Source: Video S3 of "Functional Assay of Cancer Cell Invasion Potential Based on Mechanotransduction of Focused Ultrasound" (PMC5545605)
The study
The authors apply low-intensity focused ultrasound, a non-contact mechanical stimulus, to cultured human prostate and bladder cell lines of differing invasiveness, and image intracellular calcium in hundreds or thousands of cells at once.

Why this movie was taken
It is one of a set of recordings of prostate lines under the same stimulus. It shows PC-3 cells, a highly invasive prostate cancer line, with no drug treatment stated. Cells are loaded with Fluo-4 AM (greyscale; brighter when calcium rises). Single panel, wide-field epifluorescence, 4× objective. A red asterisk marks the centre of the 38-MHz ultrasound focus (about 150 µm across); it appears when stimulation starts and disappears when it stops. Each experiment was recorded at 1 Hz for 300 s, with ultrasound on from 50 to 200 s. Playback is 60× real time; if the file covers the whole recording, its 149 frames are about 2 s apart. No clock or scale bar is visible in the first and last frames.

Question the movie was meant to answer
Does calcium fluorescence in these cells change before, during or after ultrasound, and if so when and where relative to the focus?

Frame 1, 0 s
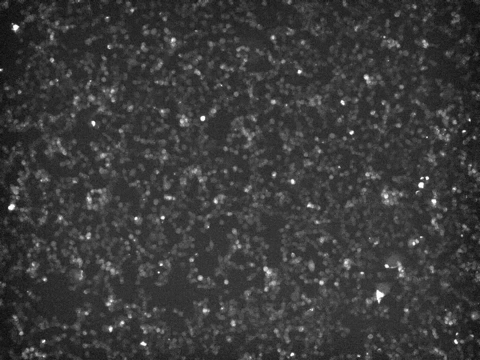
These are PC-3 cells, a highly invasive human prostate cancer line, growing as a patchy layer of thousands of cells with clusters, loose chains and bare gaps between them. Like other cells, they are known to hold resting cytosolic calcium near 100 nM, thousands-fold below the medium, by pumping it out across the plasma membrane and into the endoplasmic reticulum. That steep gradient lets a brief channel opening act as a signal. Focused ultrasound will push on a patch about 150 µm wide, only a small group of cells. Force could open stretch-sensitive channels, or make cells release ATP, which would act on neighbours' purinergic receptors and release stored calcium through IP3. The first route alone should stay near the focus, while the second could spread, even across gaps.

The culture is now unstimulated, with no focus marker present. Most cells show dim, fairly even Fluo-4 signal, consistent with resting calcium, and no group of cells stands out as a coordinated response. The scattered, very bright, compact cells are probably stressed or dying cells with high calcium, or heavily dye-loaded ones; Fluo-4 brightness also depends on dye content and cell thickness, so one frame cannot separate these. Each cell's later change from its own baseline will be the meaningful measure.

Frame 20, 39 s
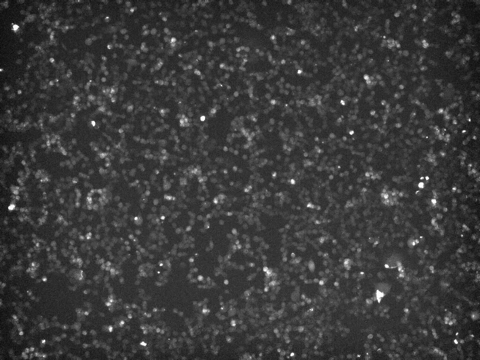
The PC-3 layer is still at rest, and almost every cell holds its Fluo-4 signal near its own starting level, so calcium leak and pumping appear balanced. The one clear change is a short row of cells that appears beside the ring-shaped cluster. It first shows at about 26 to 30 s as a blurred patch at one end of the ring, then shifts along the ring's side, and by 34 to 39 s sharpens into a line of separate bright cells. This is probably a loosely attached chain moving and settling into the focal plane, not seated cells firing together: the row changes place, while the ring and the attached cells around it stay the same.

Clear spontaneous calcium transients are therefore nearly absent, which gives a low background for judging any ultrasound response, although moving clumps can mimic a calcium rise. The very bright compact cells stay bright throughout, which fits lasting calcium overload or heavy dye loading rather than brief signalling.

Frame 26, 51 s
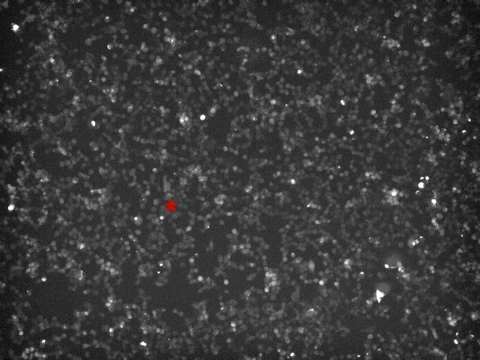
Ultrasound has just begun, and the PC-3 cells around the focus show no clear calcium rise in the first few seconds. The marker is present from 47 s, slightly before the nominal 50 s. From 47 to 51 s, loosely attached clumps and chains across the whole field shift and re-form: the ring opens and a strand now extends from it, the row beside it and a bright pair touching the focus are lost, and bright cells within distant clusters change places. About as many cells brighten as dim, and they are not gathered around the focus, while most spread, attached cells stay where they were.

This pattern fits physical displacement better than calcium signalling, perhaps from fluid motion or a jolt as the transducer is driven; a break in the recording is also possible. It is too fast and too scattered for a messenger diffusing from the focus. The missing rise does not exclude a later response: ATP release or IP3 signalling could take seconds to build.

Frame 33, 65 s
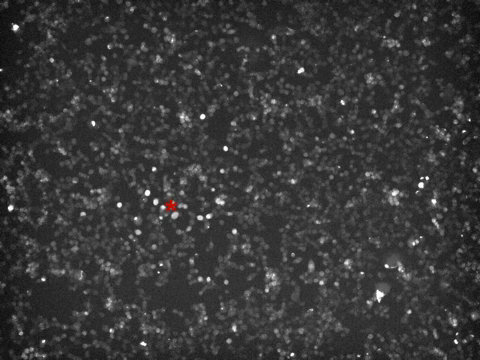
The PC-3 cells around the focus now begin a calcium response, about 14 s after the marker appeared. They stay near baseline through 57 s. A few cells beside the focus brighten faintly by 61 s and strongly by 63 s, and by 65 s responders are scattered roughly ten or more cell diameters out, probably beyond the 150-µm focal patch, while most of the layer stays quiet.

Stretch-channel opening alone would normally act within a second or so, so the delay suggests that something accumulates to a threshold, such as released ATP driving IP3-mediated store release. Responders separated by gaps and unresponsive cells fit a diffusible messenger better than junction-to-junction spread. The outward order is loose, though: one distant cell starts rising almost with the nearest ones, so weak force or flow outside the focus remains possible. The patchiness probably reflects differences in receptors, stores or sensitivity. A brightening far across the field is probably spontaneous.

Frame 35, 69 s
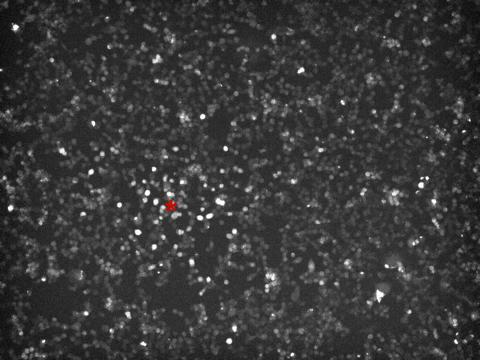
The PC-3 response is now recruiting cells rapidly and steadily: responders roughly double between 65 and 67 s and number more than a hundred by 69 s. More than half of the cells within about 7 cell diameters of the focus have responded, about a quarter at 7 to 13 diameters, and fewer than one in ten beyond that, with a few 30 or more away. Many newcomers lie among the early responders and were quiet at 65 s, so part of the earlier patchiness was a difference in latency, probably reflecting how much agonist each cell needs before its stores release calcium.

Recruitment outward and across bare gaps still favours a diffusible signal such as ATP. The reach looks large for simple diffusion from the focus in about 20 s, so responding cells may release more ATP, or acoustic streaming may carry it; neither is visible here. The farthest bright cells could still be spontaneous.

Most early responders stay bright, so calcium entry or release still matches removal, but a cell touching the focus has already dimmed, suggesting that its pumps are starting to clear calcium.

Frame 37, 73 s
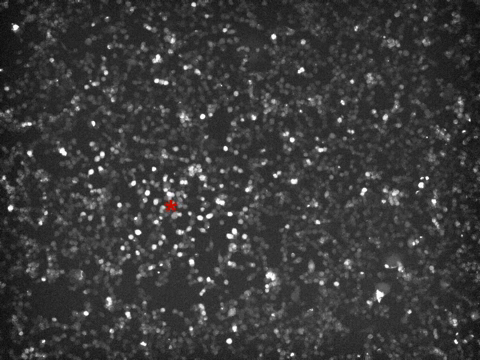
The PC-3 calcium response is spreading well beyond the focal neighbourhood and is still filling in close to it. Recruitment is continuous: about 160 cells have brightened by 71 s, including a rising rosette-like cluster near the focus, and more than 200 by 73 s. Nearly two-thirds of the cells closest to the focus have now responded, against about one in six at 20 to 30 cell diameters and one in twenty at 30 to 40. The new responders lie in several directions, many across bare gaps.

The distant brightenings now far exceed the resting background, so most are probably evoked, which weakens my earlier suggestion that they were spontaneous. Their neighbours often stay dim, so a brightness or focus shift cannot explain them. ATP diffusing from the focus alone is unlikely to reach this far in about 25 s; relay by ATP-releasing responders, streaming, or weak force beyond the focus are better candidates. The lack of a clean front suggests that sensitivity matters as well as distance.

Most early responders stay bright, while a few beside the focus fade slightly, perhaps as calcium removal begins to overtake supply.

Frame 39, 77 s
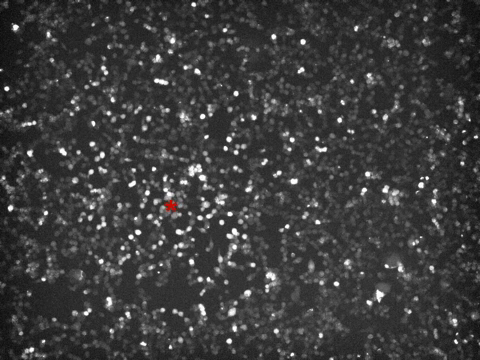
The PC-3 calcium response keeps expanding as the first responders begin to recover, so cells at different stages now coexist. About a hundred more cells switch on between 73 and 77 s, as many by 75 s as after it: some fill in among the early responders, and others form a broad, loose halo around them, including small groups across bare gaps. Beyond about 30 cell diameters roughly nine cells in ten are still quiet, so distance still matters even though no sharp front appears.

A few early responders near the focus have dimmed while neighbours stay bright or switch on. That mix argues against a focus shift and fits calcium removal overtaking release, probably through ER and plasma-membrane pumps as release channels inactivate. Continued recruitment while nearby cells fade fits a travelling or relayed signal, though continuing ultrasound could also recruit slower cells directly.

Newcomers join at a similar rate from one frame to the next, so the layer shows no rhythmic pulsing: each cell fires on its own schedule within a broad outward trend.

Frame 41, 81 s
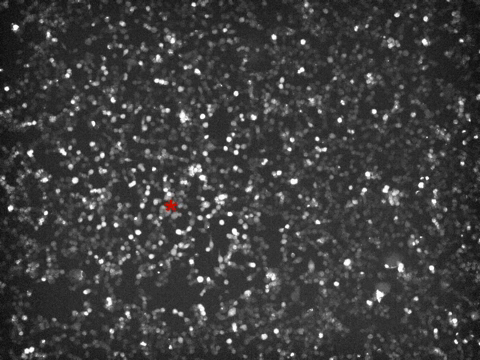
The PC-3 response keeps expanding and its balance is moving outward: over a hundred more cells switch on between 77 and 81 s, in both halves of the interval, at a typical distance of about 30 cell diameters, compared with about 17 at 69 s. Scattered cells toward the periphery brighten on several sides, including isolated ones in the previously quieter region far from the focus. Closer in, average signal is past its peak: several early responders have faded, including a cell just beside the focus, although most neighbours stay bright.

These cells dim while ultrasound continues, so sustained force does not hold their calcium high. Probably their IP3 receptors inactivate, stores partly empty or purinergic receptors desensitize while pumps clear calcium. Later onset farther away supports a spreading messenger, such as ATP released again by responders, over force acting everywhere at once. Quiet cells remain between the newcomers, so individual sensitivity still blurs any front. A few remote brightenings could still be spontaneous.

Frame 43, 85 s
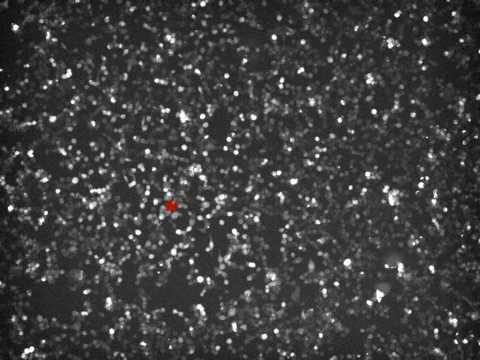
The PC-3 response is recovering at the focus but still growing across the rest of the layer, with ultrasound still on. By 85 s many early responders near the focus have dimmed, including cells just beside it, while others stay bright. Their calcium removal now probably outpaces release and entry. The fading is partial and uneven, suggesting that cells differ in store content, receptor desensitization or pump rate.

Over the layer as a whole, recruitment still far exceeds recovery: about a hundred cells switch on between 81 and 85 s, mostly 20 or more cell diameters out, and only about a quarter as many switch off. A few quiet cells among the fading ones join in too, and farther out a short chain and part of a distant cluster brighten. Opposite changes in nearby cells argue against bleaching or a focus shift as the whole explanation. The late starters show that a stimulus, either lingering messenger or the continuing force, is still present where the first cells are recovering. Recovery therefore probably lies at least partly within each cell, rather than simply reflecting loss of the signal.

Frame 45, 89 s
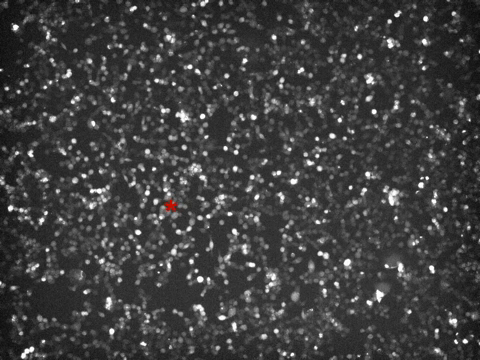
The PC-3 layer is still gaining responders, although the cells around the focus are recovering. More than a hundred cells switch on between 85 and 89 s, mostly outside the focal neighbourhood, against about forty-five that switch off, so nearly four cells in ten are now clearly above baseline. A striking newcomer is a large, well-spread cell about 30 cell diameters from the focus, beside a bare gap. It is barely visible at 85 s, slightly brighter at 87 s and distinct at 89 s.

Nearer the focus, several early responders keep fading but remain above their resting level, so pumps are probably working against some continuing release or entry. The large cell's rise over a few seconds could reflect calcium release spreading through a bigger cytoplasm, or a weak stimulus that slowly recruits its IP3 receptors. So many onsets at large distances, some 40 s after stimulation began, fit a lingering or relayed messenger reaching cells of different sensitivity; spontaneous activity could explain only a few.

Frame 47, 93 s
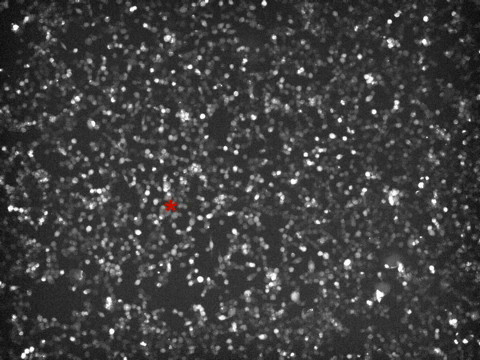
The PC-3 response is now close to its widest extent: a little over two cells in five are clearly above baseline at 93 s. About a hundred more switch on between 89 and 93 s, in both halves of the interval and mostly far from the focus, while about half as many switch off. Nine in ten of the cells nearest the focus have responded at some point, against roughly four in ten beyond 30 cell diameters, so the response still carries the imprint of its origin.

Recovery is spreading as well. Many responders around the focus have dimmed, and the compact bright cluster farther out on one side has faded too, as expected if each cell's release is transient and pumps then refill the ER or export the ion. Many cells remain moderately bright, so clearance is incomplete, perhaps because some store release or store-operated entry persists. The large, well-spread cell beside the distant gap is still brightening, giving it a rise of several seconds. Cells rising beside cells that fade argue against simple bleaching and fit a lingering or relayed messenger such as ATP.

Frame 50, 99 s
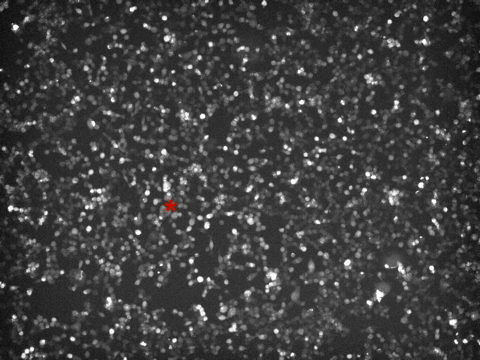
The PC-3 layer reaches its turning point under continuing ultrasound: between 93 and 99 s about as many cells switch off as switch on, roughly a hundred each, so the share of active cells holds near two in five. The newcomers lie mostly 30 or more cell diameters away, while many responders around the focus, and now some in the outer layer, dim. The large, well-spread cell beside the distant gap has peaked and fades steadily from 95 s, with most of its rise gone by 99 s. Its transient lasts roughly 12 s at half height, so even a large, late responder can clear its calcium quickly, probably by pumping it into the ER and out of the cell.

A few cells near the focus do the opposite: a cell in the small clump beside it, one next to the nearby bright chain, and others about 10 to 15 cell diameters away brighten from 95 to 97 s and stay bright. A usable stimulus therefore still reaches this area, about 50 s after onset. These could be very late first responses or repeat releases from refilled stores, as in IP3-driven oscillations; both fit lingering ATP or continuing force.

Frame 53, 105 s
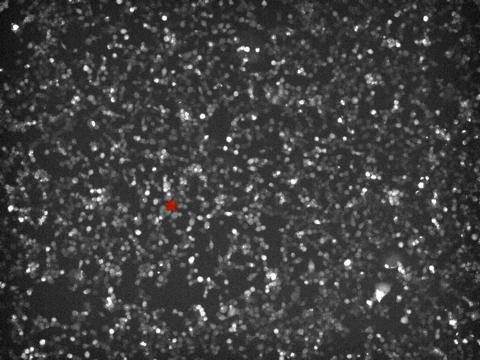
Recovery now outpaces recruitment across the PC-3 layer, although ultrasound continues: from 99 to 105 s about twice as many cells switch off as switch on. Many responders near the focus have dimmed, including cells beside the nearby gap and in the cluster just past it, so calcium removal outpaces release and entry there.

Recruitment is still substantial, with about seventy cells switching on, typically around 35 cell diameters away, most of them for the first time. A small row at about that distance brightens, while a broad, diffuse cell group near the far margin and a large, well-spread cell touching a very bright compact clump rise more gradually and are still brightening at 105 s. This resembles the earlier large cell's rise, so a bigger cytoplasm may take longer to fill with released calcium, though weak stimulation would look similar.

So many late, distant onsets during central recovery fit a lingering or relayed messenger such as ATP; spontaneous firing at the quiet rate seen before ultrasound could supply only a small part of them.

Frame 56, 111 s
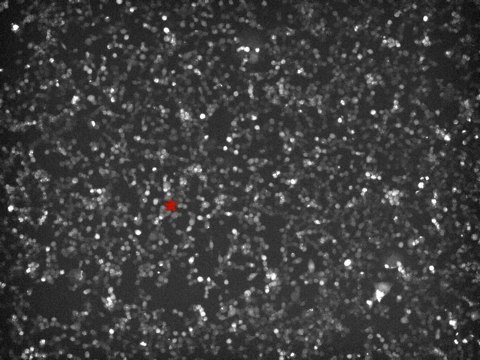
The PC-3 layer is moving back toward rest under continuing ultrasound: from 105 to 111 s almost three cells switch off for every one that switches on, and the active share falls from over a third to under a third. A late, slow responder has joined the recovery. The large cell touching the very bright clump peaks near 107 s and fades from 109 s, while the diffuse cell group near the far margin has stopped rising and holds its level. Such a brief transient so late suggests that this cell, too, limits its own release, probably as IP3 receptors inactivate and pumps clear calcium.

Around the focus, several responders also dim by 109 s, including cells in the chain beside it, but many stay partly bright, so clearance remains incomplete. Recruitment has slowed but not stopped: about fifty cells respond for the first time, including one about 15 cell diameters from the focus and others far across the layer. Lingering ATP or weak force could reach these, and some may be spontaneous. Opposite changes among cells argue against bleaching as the whole explanation.

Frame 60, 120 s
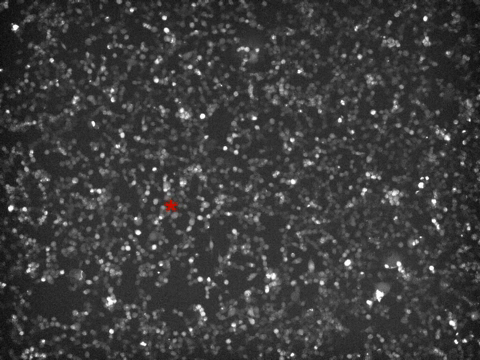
The PC-3 layer continues its recovery under ongoing ultrasound: the active share drops from about 30% to 23% between 111 and 120 s, three cells switching off for each one that switches on. Around the focus most active cells keep falling, so their pumps still remove calcium faster than it is released or enters, though many remain above baseline.

A few cells there run against the trend. Two, about 9 and 12 cell diameters from the focus, begin to brighten by 116 s and are strong by 118 to 120 s. The nearer one had already fired near 69 s, so this is a second release, which implies that its stores have refilled. Scattered cells elsewhere in the layer, some forty in all, also switch on. A stimulus is therefore still effective about 70 s after onset, whether lingering ATP or continuing force, though isolated spontaneous activity is also possible.

Elsewhere, the large cell touching the very bright clump keeps fading while the clump stays bright, the diffuse group near the far margin now fades too, and a distant bright pair dims by 118 s. Removal exceeds supply in these late or remote responders as well.

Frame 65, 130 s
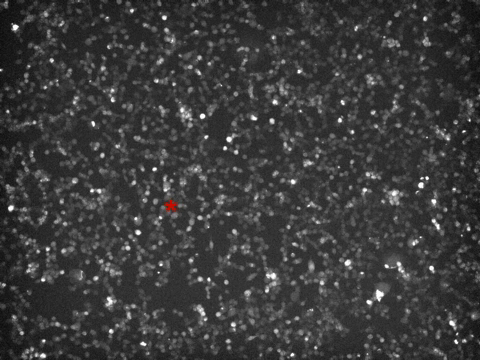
The PC-3 layer moves further toward rest under continuing ultrasound. The active share falls from about 23% to 16% between 120 and 130 s, and responders dim on all sides of the focus, so calcium removal exceeds release and entry across much of the layer. Bleaching may add to this broad fading, but it cannot explain the cells that brighten.

Some thirty to forty cells switch on in this time, spread thinly over the layer. Among the clearest are one about 30 cell diameters from the focus by 124 s, and one about 18 away at the edge of a bare gap, rising from 126 s and still bright at 130 s. The bare-gap cell had already fired near 77 and 105 s, so it is releasing calcium for a third time at a steady interval of about 25 s. This late activity therefore mixes first responses with repeats and does not look like a continuing outward front. More likely, individual cells are crossing threshold under lingering ATP or weak force, or cycling as their stores refill; spontaneous release could account for a few.

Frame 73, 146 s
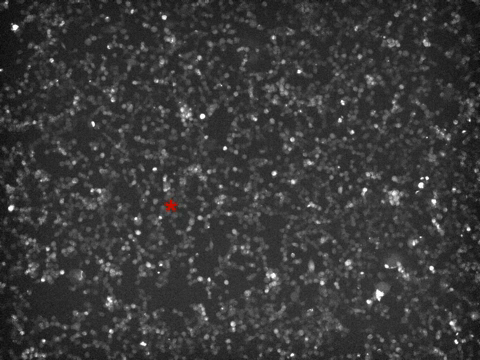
The PC-3 layer continues toward rest under ongoing ultrasound; by 146 s only about one cell in twelve is still clearly above baseline. At the edge of the bare gap, the cell that fired near 130 s begins to weaken by about 136 s, is about half down by 140 s and is close to rest by 146 s, while a compact neighbour stays bright throughout. This third transient lasted roughly 15 s at half height, about the typical length across the layer. Such self-limited release again fits IP3 receptor inactivation with calcium pumping, whereas the neighbour may be overloaded or heavily dye-loaded.

Most active cells around the focus and farther out also dim, with bleaching a possible minor contributor. About thirty cells oppose the trend over these 16 s; among them, one about 25 cell diameters from the focus becomes distinct by 140 s, and another about 20 away is clearly on by 144 s. Nearly 100 s into stimulation, such isolated onsets could reflect lingering ATP, weak force or repeat release, but they are now sparse enough that spontaneous activity is plausible for many.

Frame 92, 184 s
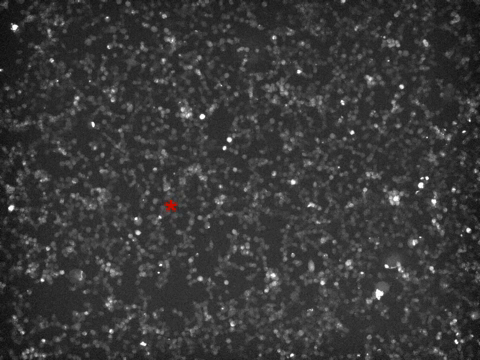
The PC-3 layer keeps settling under ongoing ultrasound, but a small minority of cells fire rhythmically. The bare-gap cell begins to rise at 152 s, is bright at 158 s, weak at 166 and 172 s, and bright again from 178 to 184 s. It has now fired five times, near 77, 105, 130, 156 and 180 s, so its interval is steady at about 25 s. A cell about 8 diameters from the focus also fades by 166 s, re-brightens to a peak near 176 s and dims by 184 s, and another about 29 diameters away, pulsing since 77 s, fires again near 170 s.

Such pulses fit IP3-driven oscillations, with stores refilling between releases. In other recordings of PC-3 cells under focused ultrasound, single, double and oscillating responses occur, and only single spikes remain without external calcium (PMC7325310), so calcium entry probably helps these cells refill. The bare-gap cell was flat before ultrasound, so its rhythm was probably evoked, although lingering ATP and continuing force cannot be separated here. Most other active cells dim gradually, suggesting net calcium removal.

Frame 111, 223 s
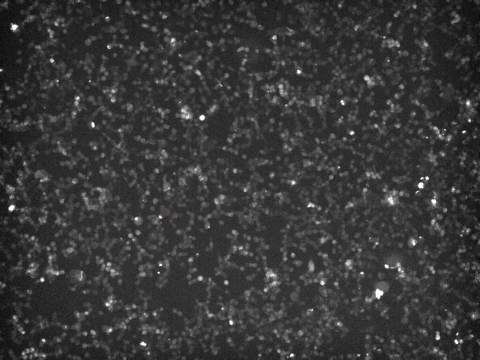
Ultrasound ends between 197 and 203 s, and the PC-3 layer continues its slow decline without a synchronous drop or off-response. Most calcium had already fallen during stimulation, so recovery was largely set by the cells themselves rather than by the force stopping.

The repeat firers carry on across the switch-off. The cell about 8 diameters from the focus dims by 191 s, is very bright at 197 and 203 s, and is dim again by 211 s. The bare-gap cell weakens after 189 s, is lowest near 195 s, fires a sixth time at 201 to 205 s, weakens at 211 s and is quiet by 217 s, keeping its interval close to 25 s. Its pulse outlasting the force fits IP3-driven cycling sustained by lingering ATP or intrinsic activity. Both are quiet at 223 s, but that pause is too short to show that oscillation has stopped.

A few cells near the far margin brighten slowly from about 203 to 223 s, without the force, and one on the ring's edge starts a similar slow rise. These steady climbs do not look like the earlier brief transients; they could be late responses, or compact cells gradually losing calcium control.

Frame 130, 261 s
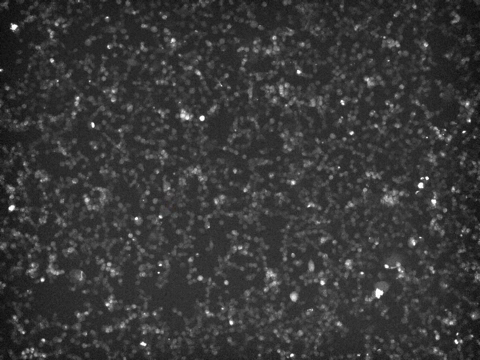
The PC-3 layer is close to a quiet steady state about a minute after ultrasound ended, with most cells holding their Fluo-4 signal and neither a rebound nor a new wave around the former focus. Calcium supply and removal therefore appear nearly balanced again.

A few cells remain excitable. The bare-gap cell fires once more near 239 s, but weakly and after a longer pause of about 36 s, as if its drive were fading. A large cell about 30 cell diameters from the focus is indistinct through 255 s and bright by 261 s. It lies exactly where the large, well-spread cell fired around 90 to 99 s, so its stores have refilled and it can release again without ongoing force. One cell on the ring's edge keeps rising slowly and steadily, more like gradual calcium overload than a transient. The small group that becomes bright on the far side of the layer first appears as blurred patches and then sharpens into separate cells, so it is probably a loose clump settling into focus rather than a calcium response. Residual ATP may support the isolated firing, although spontaneous release is equally possible.

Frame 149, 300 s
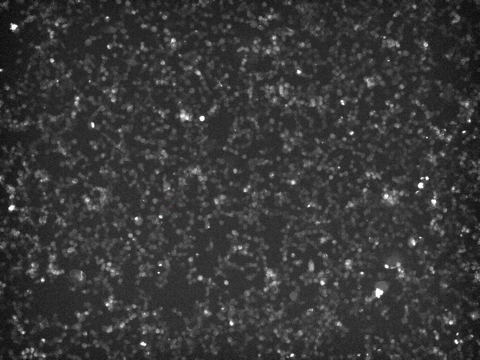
The PC-3 layer ends close to rest, about 100 s after ultrasound stopped, with no second wave around the former focus. Most cells hold steady, so calcium entry and removal are again nearly balanced.

The large cell that was bright at 261 s is already weaker by 268 s and close to background by 280 to 288 s, so its pumps clear calcium without any change in force, much as they did near 95 to 99 s, though more slowly. One cell in the distant compact cluster does the opposite, climbing gradually since about 255 s and staying bright to the end, which looks more like sustained overload than a transient. Between 268 and 280 s a loose clump near the layer's edge moves across a bare gap as a blurred patch and settles as a short chain of bright cells; this is movement of weakly attached cells, not new calcium release.

Overall, the ultrasound response began some 12 to 14 s after onset, spread far beyond the focus, and largely subsided while the force continued. This favours a diffusible or relayed signal with self-limited release in each cell, but without blockers the movie cannot identify the messenger or channel.

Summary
PC-3 cells keep cytosolic calcium low by pumping it into the ER and out of the cell, so brief release or entry acts as a signal. Before ultrasound the layer was quiet; its one clear change was a loose chain of cells moving into focus. As the marker appeared (47 s), loosely attached clumps shifted across the field, without a calcium response near the focus. Cells beside the focus brightened from about 59–61 s and clearly by 65 s. More than a hundred had joined by 69 s, and recruitment then ran steadily outward and across bare gaps. Nearest cells peaked at about 73–77 s, but the layer as a whole peaked at 93–99 s, with just over two in five cells active at once. Recovery dominated after about 100 s, although ultrasound continued; 16% were active at 130 s and 8% at 146 s. About three-quarters of cells responded at some point, typically once, for about 16 s at half height; a minority fired repeatedly. Switch-off near 200 s caused no synchronous change, and by 300 s most cells were back at their level just before the response. Delay and spread favour a released messenger, probably ATP, with self-limited release in each cell; the movie shows neither directly.

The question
Yes: Fluo-4 fluorescence changes strongly during ultrasound. The response starts near the focus and reaches a quarter of cells at about 67 s within 7 cell diameters, 75 s at 13–20 and 87 s at 40–60, an outward shift of roughly 2 cell diameters per second. Near the focus about nine in ten cells eventually respond; at 40–60 diameters about two-thirds do. It largely subsides by 146 s with ultrasound still on. Afterwards (203–300 s) only isolated cells fire, with no off-response or second wave.

The movie answers when and where clearly, to within a frame or two (2–4 s). It answers cause only partly. In the companion recordings under the same protocol, weakly invasive BPH-1 and PNT1A cells barely change (about 1% or fewer active at once), so illumination or stimulation alone does not create such a signal in every line. There is no PC-3 sham or repeat here, and raw brightness is not calibrated calcium.

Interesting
First, the response is delayed, spreads outward and crosses gaps, which suggests a diffusible, possibly relayed signal rather than surface stretch channels alone. In another study of PC-3 cells under 46-MHz focused ultrasound, apyrase, suramin or PPADS abolished the response, and pannexin-1 was implicated both in ATP release and in release from the ER (PMC7325310). I am confident of the pattern and fairly confident of the ATP reading. The invasive DU-145 recording, however, reaches a quarter of cells at similar times at all distances, so streaming or weak off-focus force may also matter. Imaging extracellular ATP with directional perfusion, in both lines, would separate these.

Second, most cells recover under continuing ultrasound, yet some oscillate: a bare-gap cell, flat before stimulation, fired about every 25 s from 77 s to just after switch-off, then once more, weakly, at 239 s. Adaptation is clear and bleaching is small, since responders end within a few per cent of their pre-response level. That the rhythm was evoked is likely; its IP3 basis is a guess. IP3 receptor or SERCA inhibition, calcium-free medium and a second ultrasound pulse would test store depletion against receptor desensitization.

Third, a few unusually large, spread cells rose late, and one fired again at 261 s without ultrasound. They might be multinucleate giant cells, which are enriched in metastatic PC-3 variants (PMC4633180), with different calcium handling. Confidence is low because there are so few. DNA staining after imaging, with latency compared against cell size and distance, would test this.

